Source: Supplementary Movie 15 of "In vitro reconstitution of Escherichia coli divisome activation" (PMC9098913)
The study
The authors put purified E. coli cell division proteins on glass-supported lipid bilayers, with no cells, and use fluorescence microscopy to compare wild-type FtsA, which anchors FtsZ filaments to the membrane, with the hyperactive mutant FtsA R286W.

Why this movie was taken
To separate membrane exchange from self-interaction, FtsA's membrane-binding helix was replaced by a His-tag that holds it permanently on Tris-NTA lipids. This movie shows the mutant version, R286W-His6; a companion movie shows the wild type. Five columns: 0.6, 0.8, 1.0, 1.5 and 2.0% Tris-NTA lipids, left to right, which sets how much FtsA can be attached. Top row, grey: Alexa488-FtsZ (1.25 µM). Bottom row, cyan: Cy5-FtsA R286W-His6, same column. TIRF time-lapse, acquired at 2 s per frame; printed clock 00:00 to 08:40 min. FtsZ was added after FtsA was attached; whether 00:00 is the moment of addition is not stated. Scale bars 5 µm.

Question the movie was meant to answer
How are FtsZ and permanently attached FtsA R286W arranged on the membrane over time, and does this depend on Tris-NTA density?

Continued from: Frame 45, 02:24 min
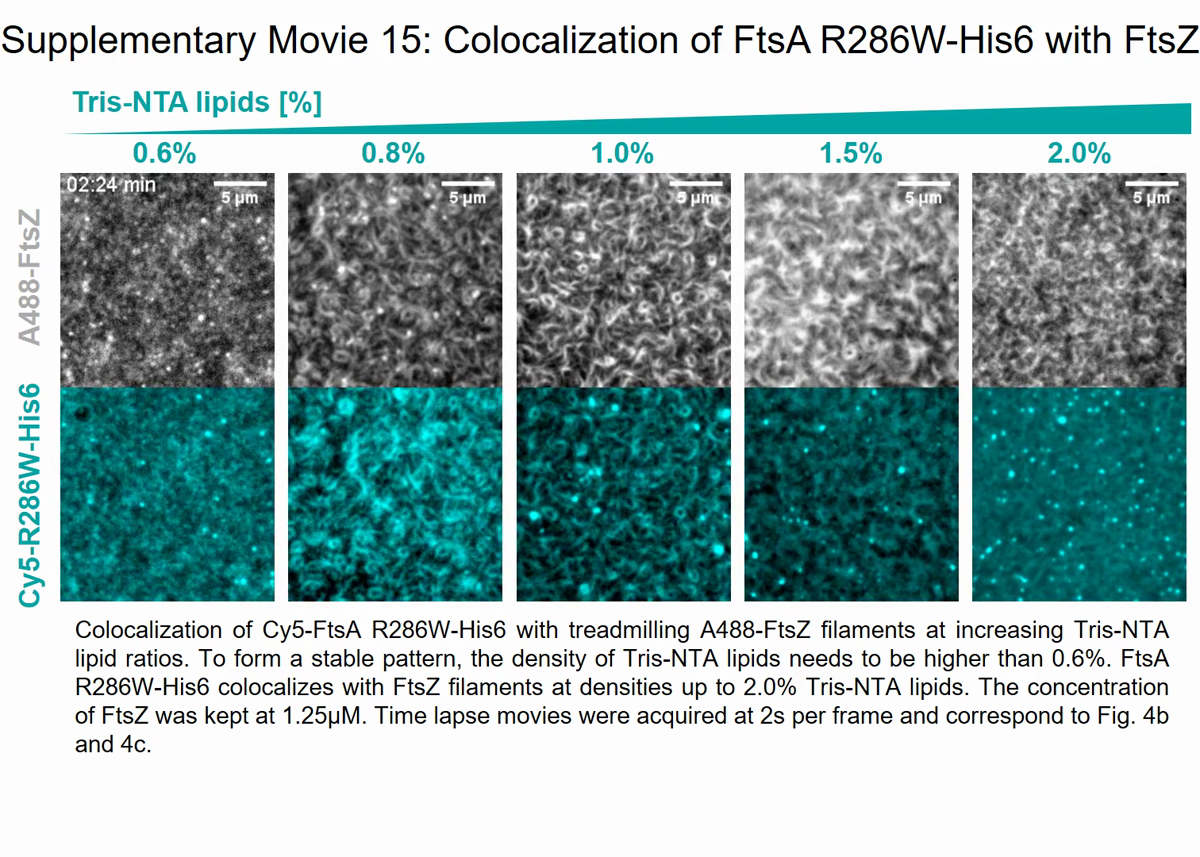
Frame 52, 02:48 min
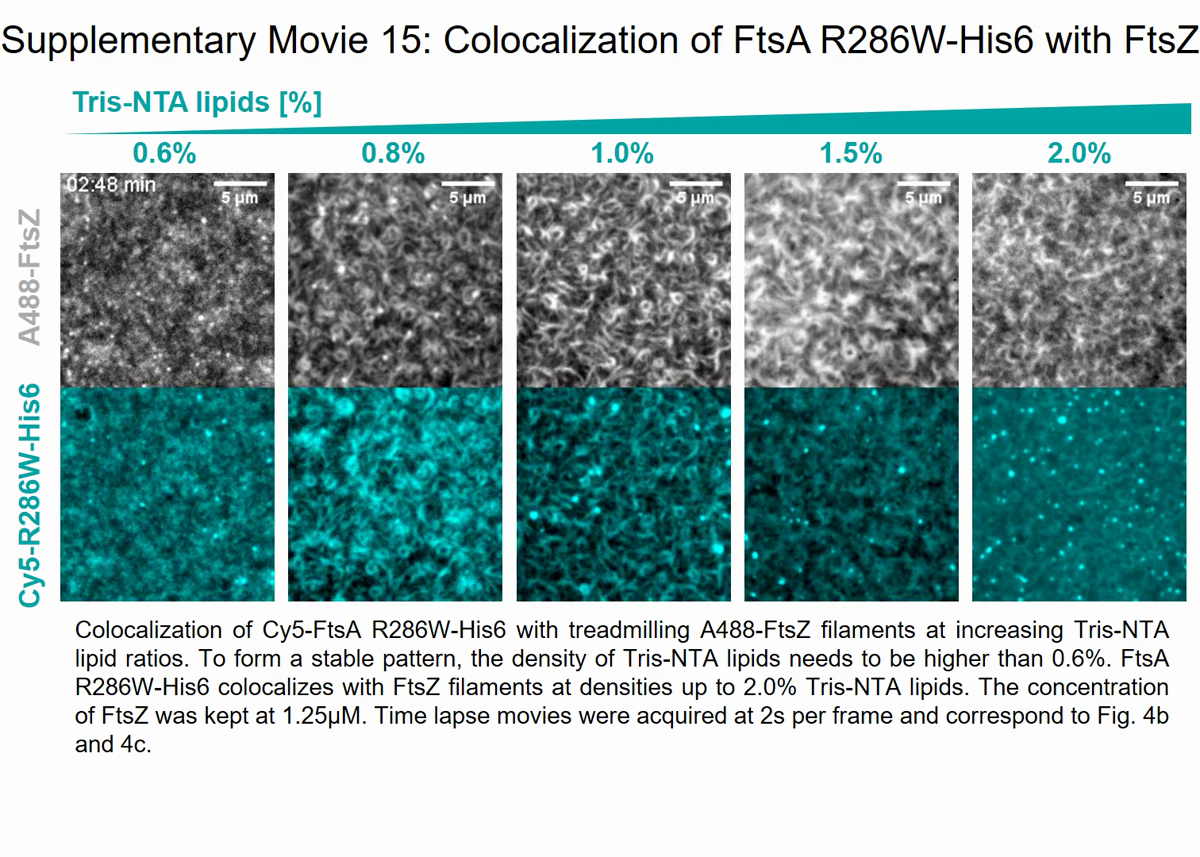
FtsZ and FtsA R286W at 0.8% are curling from open strands into small loops. Over these 24 s the remnant of the FtsA tract keeps fraying, and arcs and small rings become more common around it. More closed loops also appear in the FtsZ layer, so both proteins probably follow the same change in filament shape. As bundles come apart, shorter filaments may be freer to adopt their natural curvature and treadmill around closed paths, though rotation is not resolved.

At 0.6% FtsZ gradually becomes patchier: a broad, diffuse zone brightens across the middle while its surroundings dim, and FtsA varies in the same places at about two-thirds the depth. Filaments may be settling locally and drawing tethers in, yet no strands form, so attachment probably remains too weak for a stable network.

At 1.0% the curled mesh keeps turning over at similar density, and at 1.5% a small FtsZ ring persists amid changing strands. At 2.0% FtsA still follows the FtsZ mesh only faintly, while a rising FtsZ haze lowers the contrast of the mesh.

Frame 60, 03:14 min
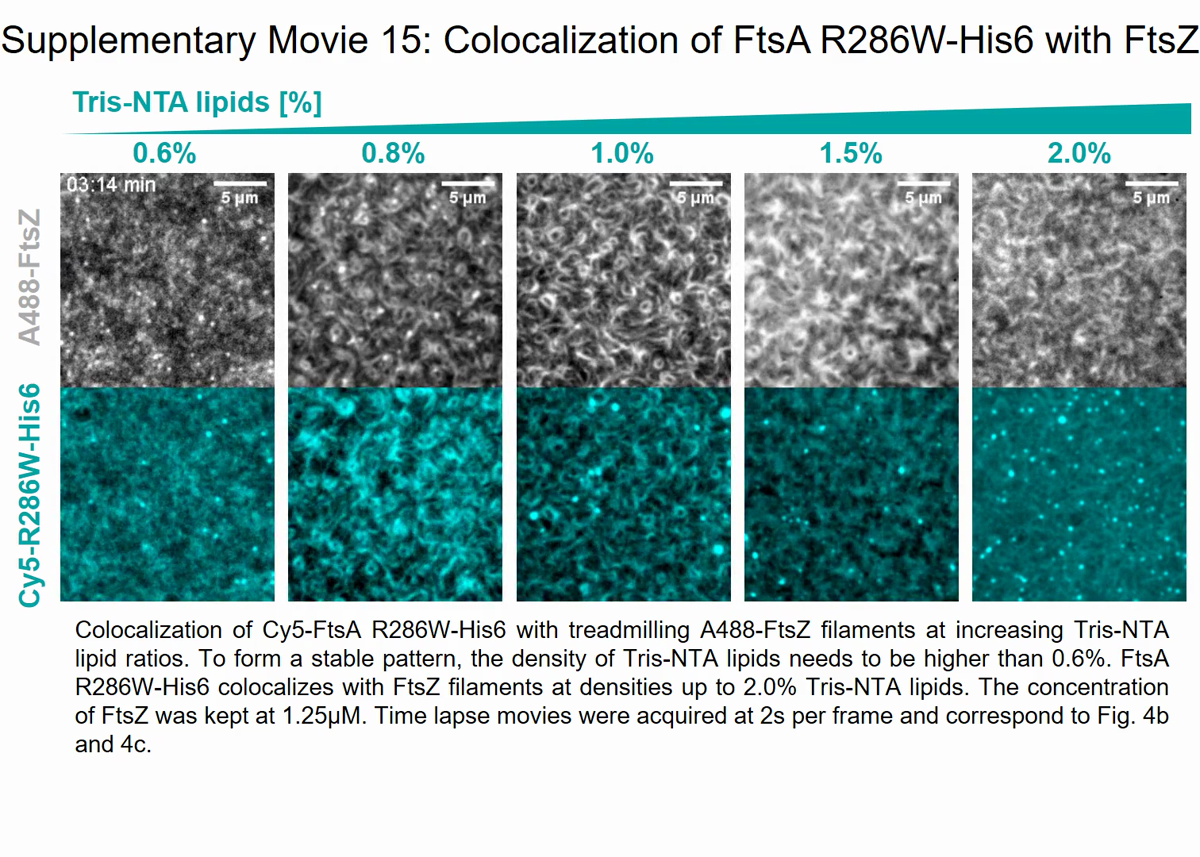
FtsZ and FtsA R286W at 0.8% are swinging back from small loops toward longer strands. Over these 26 s several closed loops open or merge into curved tracts, and FtsA gathers along them, leaving clearer dark gaps. The curling seen at 02:48 was therefore another passing phase. Filaments probably keep meeting, aligning and separating as they treadmill, while a limited pool of laterally mobile tethers is shared out again each time.

At 0.6% the FtsZ patchiness deepens: diffuse bright zones stand out more from their darker surroundings, and FtsA brightens and dims with them, though less strongly. These patches shift without sharpening into strands, which fits brief, weak attachment more than a network slowly maturing.

At 1.0% open strands keep changing around several small rings at similar density, with FtsA still forming a curved network. The FtsZ ring at 1.5% persists through this interval too. At 2.0% the FtsZ haze thickens and the mesh softens further; its last image repeats the one before it exactly, so it adds nothing new.

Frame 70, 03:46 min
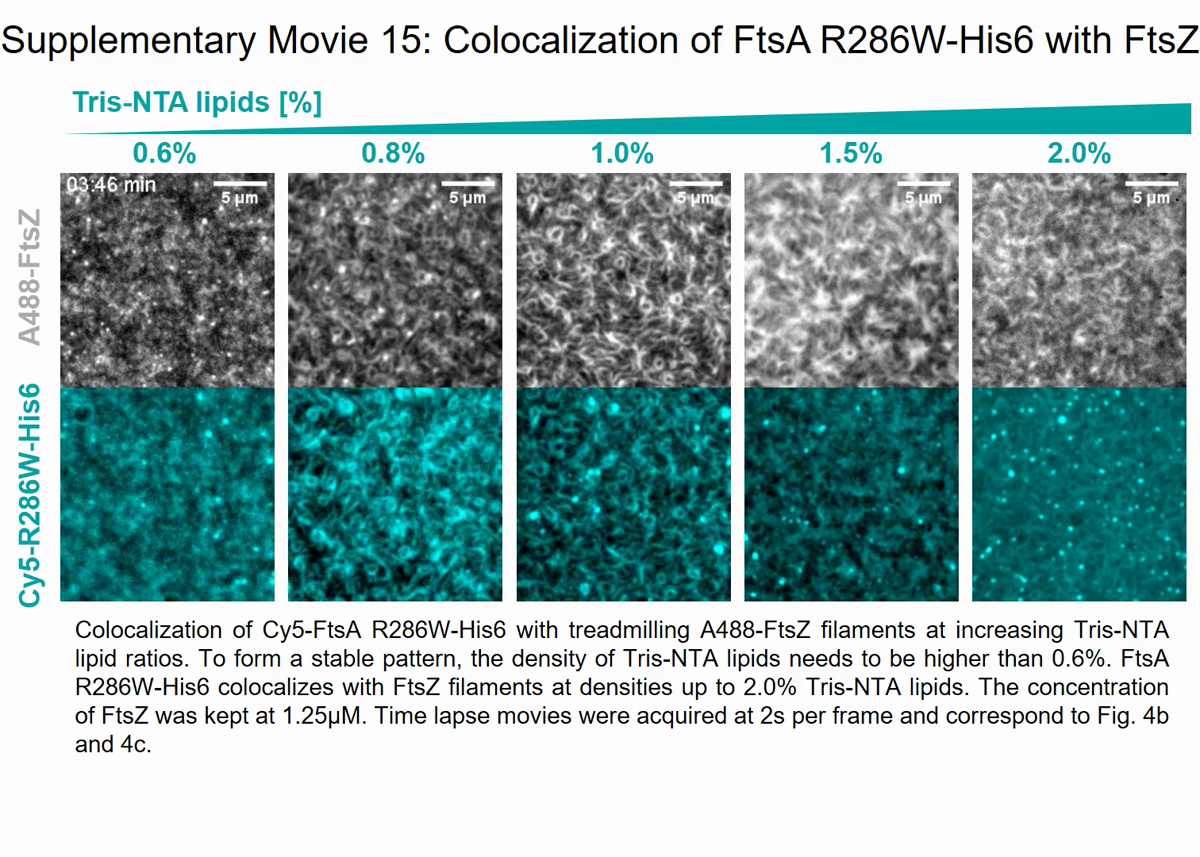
FtsA R286W at 0.8% is spreading out again as the thick tracts of 32 s ago come apart into finer curved strands and small loops. The dark gaps between them gradually fill, and FtsZ also becomes a finer, more even mesh. As FtsZ bundles split into thinner filaments, they probably offer tethers more widely scattered binding sites, and FtsA diffuses to them within the membrane. This repeated switch between bundling and spreading looks like fluctuation around a steady state rather than maturation.

At 0.6% the FtsZ patches shift and ease only slightly, with one low in the field staying bright, and FtsA still varies in step with them. Weakly held filaments that keep settling and leaving could behave this way. FtsA there looks smoother as it starts to lose focus.

At 1.0% the curled mesh keeps turning over at similar density, and the FtsZ ring at 1.5% still holds its place. At 2.0% both layers have been one repeated image since 03:10, so that column no longer reports on the system.

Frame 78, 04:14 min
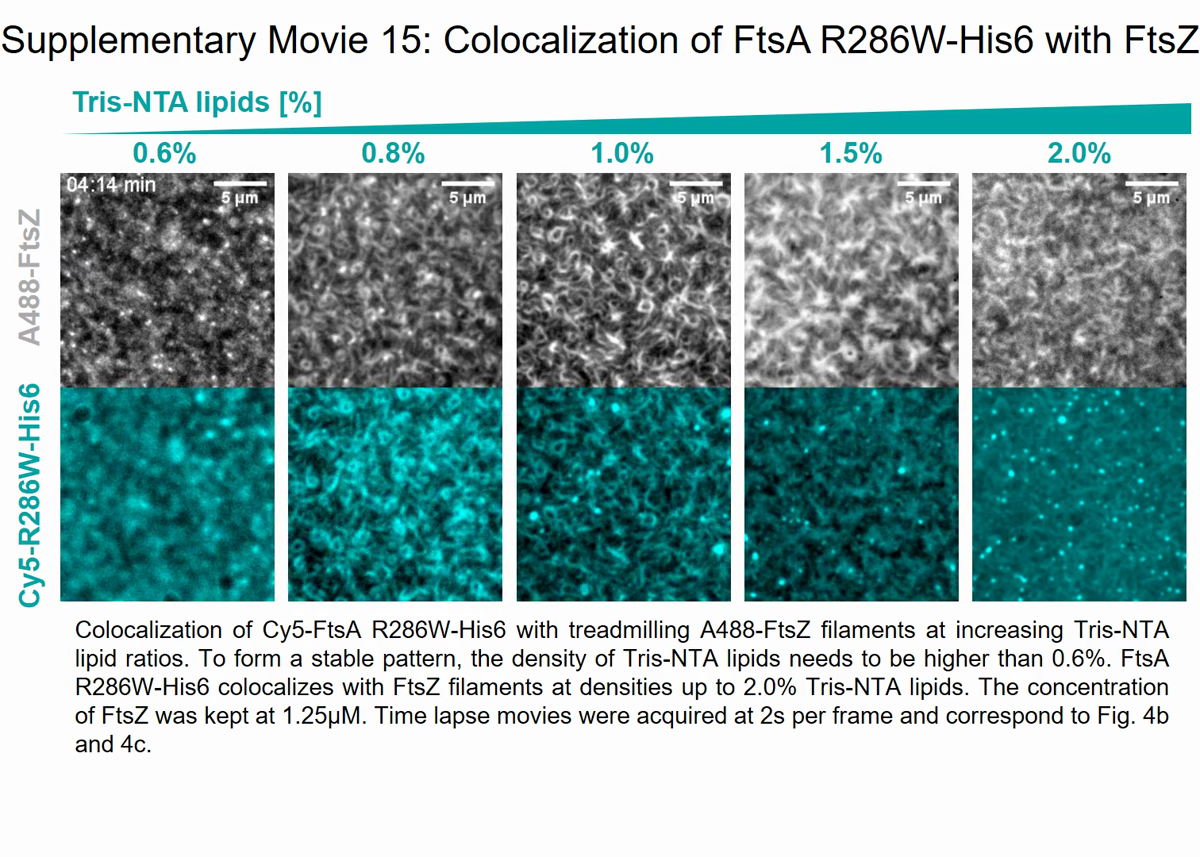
FtsZ and FtsA R286W at 0.6% are gathering together locally without building filaments. Over the latter part of these 28 s, a diffuse FtsZ patch about 2 µm across brightens in the upper part of the field to roughly 1.6 times the average, and a FtsA patch rises at the same place to about 1.35 times. Weakly held FtsZ probably collects tethers there, or a chance cluster of tethers captures FtsZ; the order is not resolved. FtsA loses focus, which exaggerates its blobs, but the sharper FtsZ layer supports a real co-patch. Recruitment therefore still works below the threshold, whereas stable filament attachment does not.

At 0.8% both layers shift back toward longer, straighter strands, with small rings scattered among them. The spreading phase seen at 03:46 has therefore turned again, as repeated meeting and alignment of treadmilling filaments would allow.

At 1.0% rings and hooks keep exchanging, with a compact bright FtsZ cluster, perhaps where several filaments cross. The FtsZ ring at 1.5% persists. The 2.0% column is still the repeated image.

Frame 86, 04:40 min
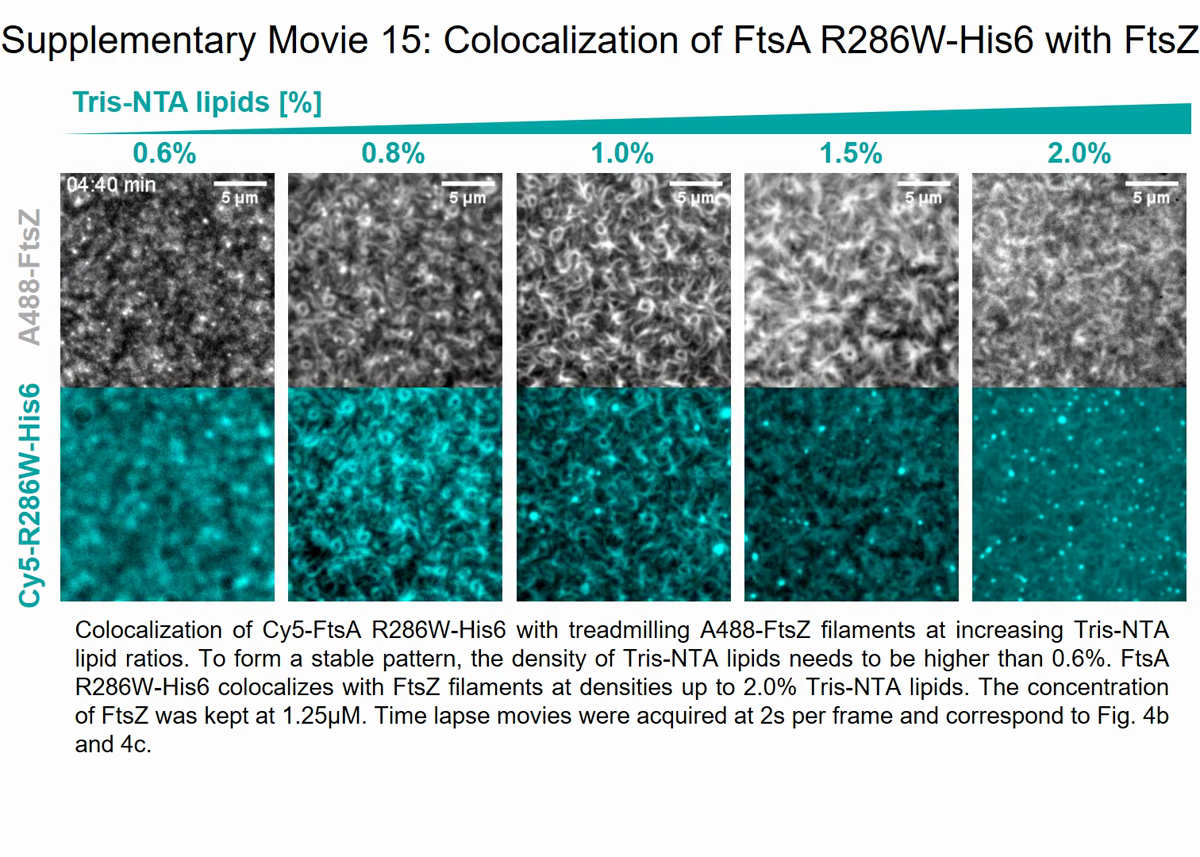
FtsZ and FtsA R286W at 0.6% are dispersing again. The shared patch holds until about 04:20 and then fades in both layers over roughly 20 s, leaving FtsZ as fine speckles and FtsA as weaker cloudiness. With so few tethers, filaments probably detach or depolymerise before enough contacts accumulate, and the freed FtsA diffuses away along the membrane. The two proteins fall together, which supports their having been gathered together, but FtsA remains out of focus and the order of loss is unresolved.

At 0.8% strands stay long in both layers until about 04:28 and then begin to curl, with FtsA outlining small loops and short arcs. Some loops hold their place as neighbouring strands change, so closed paths seem to outlast open ones here too.

At 1.0% the compact FtsZ cluster disperses into the mesh, as a temporary crossing of filaments would. At 1.5% the gaps between FtsZ bundles darken slightly while most bundles keep their places, and FtsA, though dim, thins in the same gaps.

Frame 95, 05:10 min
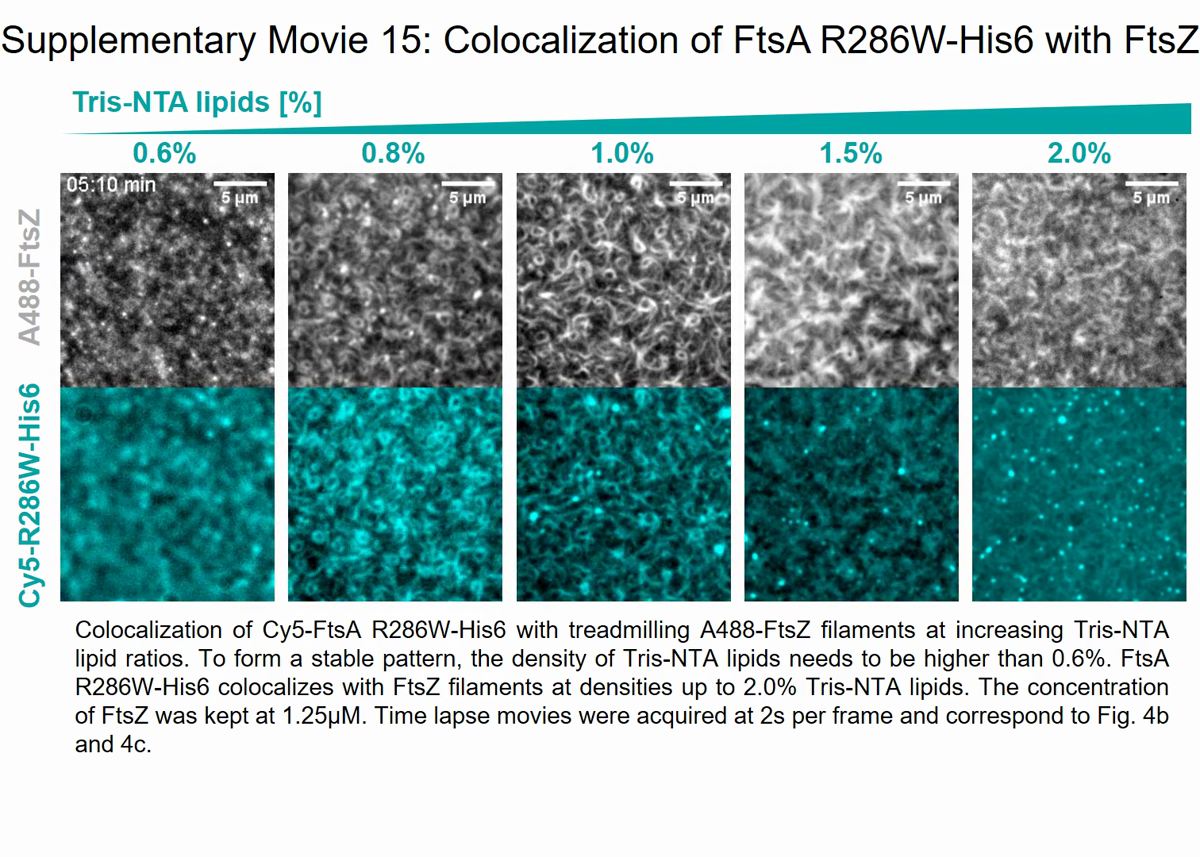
FtsZ and FtsA R286W at 0.8% are settling into a field of small loops and short arcs, with FtsA's contrast softening as its brighter tracts and dark gaps even out. Amid these loops, one straight FtsZ strand near the left edge stays visible through the interval, fading only slightly. Straight bundles and curled filaments therefore coexist rather than the whole membrane switching between them. The alternation described earlier is better read as a shifting local balance.

At 0.6% FtsZ stays patchy. A patch low in the field persists with only a modest FtsA counterpart, while a new one builds near the left edge of the upper field, and FtsA rises there too. FtsZ can evidently gather with more or less visible concentration of its tethers, although FtsA's defocus hides part of the response.

At 1.0% rings and hooks keep exchanging at similar density in both layers. At 1.5% the dark gaps between FtsZ bundles persist.

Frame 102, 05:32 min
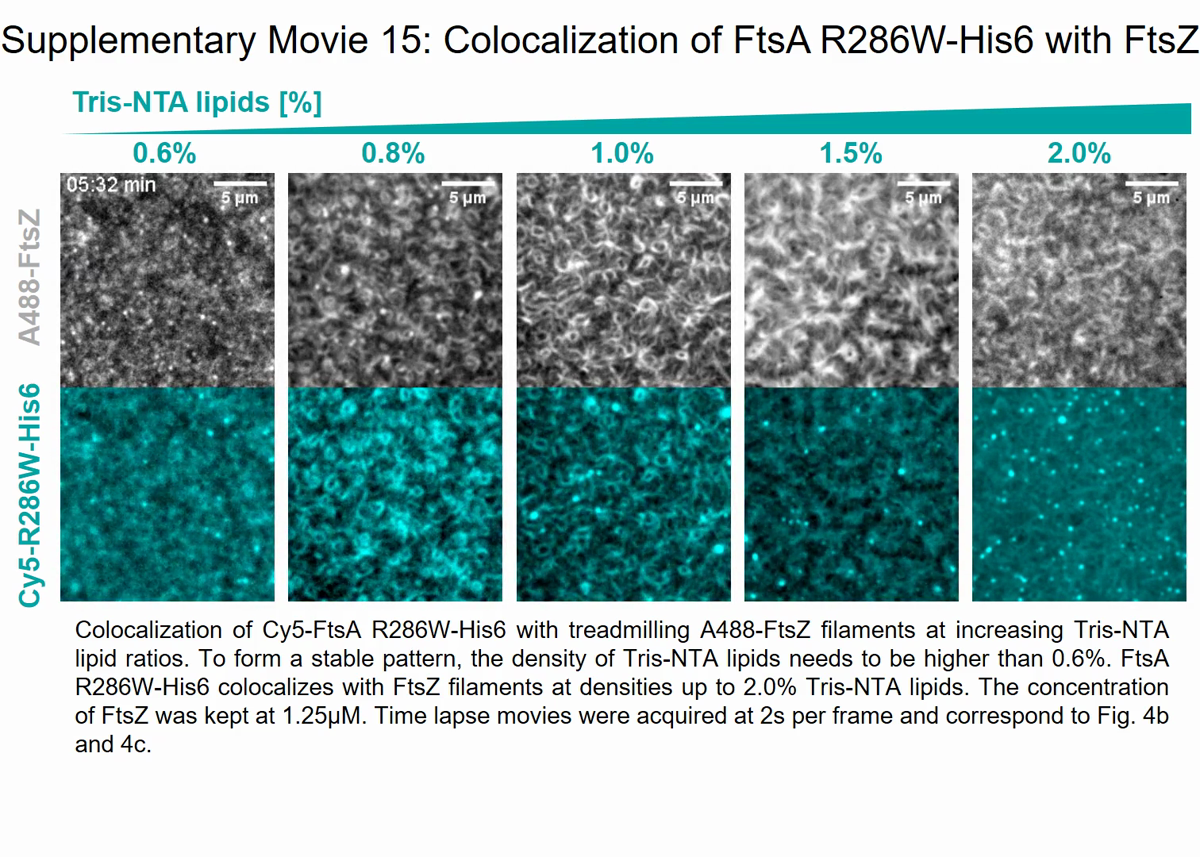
FtsA R286W at 0.6% proves to be finely mottled over the membrane, with scattered puncta but no strands. Its layer returns to focus in the last few seconds, so the missing network is real, and much of the cloudiness described in recent notes was blur. FtsZ loses its lower patch over the same interval, while the patch near the left edge grows to about 1.5 times the average with FtsA gathered beneath it. Contacts are therefore made and do collect tethers, but they remain too few or too short-lived to hold filaments.

At 0.8%, one step above the threshold, FtsA outlines rings and short arcs with darkening gaps between them, reversing the softening seen at 05:10; part of this gain comes in the last few seconds as background haze clears. One FtsA ring near the upper edge keeps its place while nearby strands change, as a closed path maintained by treadmilling would; the matching FtsZ lies outside the displaced FtsZ panel, and rotation is unresolved.

At 1.0% FtsZ keeps exchanging hooks and rings, and at 1.5% its bundles change slowly around persistent gaps.

